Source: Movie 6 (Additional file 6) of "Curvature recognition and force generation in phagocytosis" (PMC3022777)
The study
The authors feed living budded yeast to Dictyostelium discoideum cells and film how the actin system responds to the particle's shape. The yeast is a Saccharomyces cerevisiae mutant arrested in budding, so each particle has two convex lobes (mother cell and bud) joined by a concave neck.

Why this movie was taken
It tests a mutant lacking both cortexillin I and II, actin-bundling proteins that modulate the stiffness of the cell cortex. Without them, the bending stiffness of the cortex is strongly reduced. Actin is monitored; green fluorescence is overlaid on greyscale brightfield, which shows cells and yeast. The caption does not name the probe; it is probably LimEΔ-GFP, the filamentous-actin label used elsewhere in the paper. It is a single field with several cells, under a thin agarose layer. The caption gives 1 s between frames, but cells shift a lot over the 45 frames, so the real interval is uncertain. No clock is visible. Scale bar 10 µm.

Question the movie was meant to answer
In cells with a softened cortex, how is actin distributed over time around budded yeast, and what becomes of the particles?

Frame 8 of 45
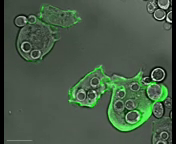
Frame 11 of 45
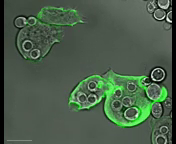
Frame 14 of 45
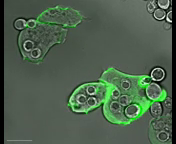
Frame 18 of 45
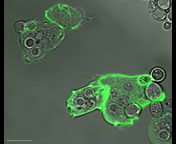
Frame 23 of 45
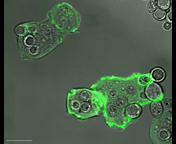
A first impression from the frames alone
The neck hold ends as the competing upper cell lets go, so the stall may be a tug-of-war rather than pure curvature sensing. Seen: through frame 14 the upper cell's tip touches the inner lobe that the dim cell is trying to engulf, and the particle does not move. By frame 16 the upper cell has separated from the lobe. The dim cell then covers the inner lobe, and the particle begins a steady inward movement, with the rim passing the neck by about frame 23. The notes record the separation but treat the stall as a neck effect. Inference: a second phagocyte may have anchored the particle or occupied its surface, so part of the pause would come from competition. The focus also changes around frames 14-16, so the order of events needs care.

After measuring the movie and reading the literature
Yeast moved before the rival cell let go
In the one event filmed, an amoeba began pulling in a budded yeast about five frames before a neighbouring amoeba came off the same yeast, so the neighbour's release did not start the movement, although a slight drag from it cannot be excluded.

When two phagocytes touch the same particle, a pause in engulfment could come from the rival's grip rather than from the shape of the particle. The first reader proposed this for the budded yeast at the upper left. It makes one sharp prediction: the yeast should stay still until the rival lets go.

In the one event available it does not. The upper cell's tip is on the inner lobe at frame 14 and off it at frames 15-16, as reported. But the yeast is already moving into the dim cell. Two trackers agree that the outer lobe is level in frames 5-9 and then descends at 0.6-0.7 px per frame through frame 14; fits restricted to frames before the separation put the onset at 8.7 or 9.5. The inner lobe moves with it, while a free yeast and the dim cell's body do not. About 1.2 um of travel precedes the release.

The dim cell's own actin fits better. Green signal at the neck rises over frames 8-14, during the contact, and peaks at 17. With the rival gone, the rim still covers only about a fifth of the outer lobe until frame 17, reaches half by 19, and waits there until 24.

Other particles point the same way. In Movie 3, a second cell leaves the outer lobe of a yeast by about frame 12, yet its neck stays actin-rich until about frame 38 and the yeast is then released. The right-hand cell here keeps strong actin at a neck from about frame 15 to 38 and then gives up, with no second cell in view, though another large yeast presses on that one. Arrests without an evident rival also appear in Movies 1, 3 and 10.

Several measurements go against a wholly passive neighbour. One tracker sees motion quicken from 0.65 to 0.90 px per frame after release; the other sees 0.71 against 0.76, and the contrast changes at that frame. The brightest part of the tip is closest only in frames 13-14, so contact at the onset rests on a dimmer rim, and a slackening then is possible. No force was measured and dwell times could not be compared.

The source paper uses this movie to show neck actin in the mutant and mentions no neighbour; it reports arrest followed by resumption elsewhere. The separation is real, the claimed order is wrong, and release as the trigger is not supported. Why the cup pauses, and whether the neighbour adds drag, remain untested.

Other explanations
1. Tug-of-war as trigger: release of the upper cell starts the motion. For: contact during the vertical standstill of frames 4-9. Against: the reader's own refuter is met in 1 of 1 event; the S3 arrest outlasts the rival. About 4%.
2. Weak drag or surface occupation: the upper cell slows uptake, slackens at frame 9-10, or delays coverage of the lobe's upper side. For: pointed tip in 12-14, ring slope 0.65 to 0.90, coverage after 17. Against: NCC slope 0.71 vs 0.76, contact brightest while the particle moves. About 13%, not excluded.
3. Stage drift or focus: free yeast still in y, onset before the focus jump. About 1%.
4. Whole dim cell shifts and carries the particle: body centroid moves slightly up, not down, and its internal yeast moves up. About 2%.

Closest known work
PMC3022777 (opened, nearest): neck arrest and later resumption, about 4 min arrest then switching within about 24 s; the same stall-then-resume behaviour; it does not discuss a second cell on the particle. PMC5897098 (opened in passages): stable actin cuff at the neck of partly engulfed Candida hyphae in macrophages; same kind of neck actin, no rival phagocyte in the passages read. Reference 2 of the source paper, known only as cited there: two macrophages pulling one erythrocyte. PMC10214445 (abstract only): passive wrapping of dumbbell particles by vesicles. Searches 21, 22, 23, 26, 33, 34 found nothing on neck dwell time under competition. Left as new: nothing positive; only that the proposed order of events is wrong here.

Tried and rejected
First automatic gap measures merged the dim cell's rim with the upper cell; replaced by an upper-right sector with a threshold sweep, still ambiguous before frame 13. Ring fit of the inner lobe after frame 16 and NCC after frame 23 lose the target and were not used; NCC fails on the free yeast at defocused frame 3. Speed-up at separation: in one tracker only. Dwell in seconds not quoted, frame interval uncertain. One-cell versus two-cell dwell comparison: not possible with these numbers.

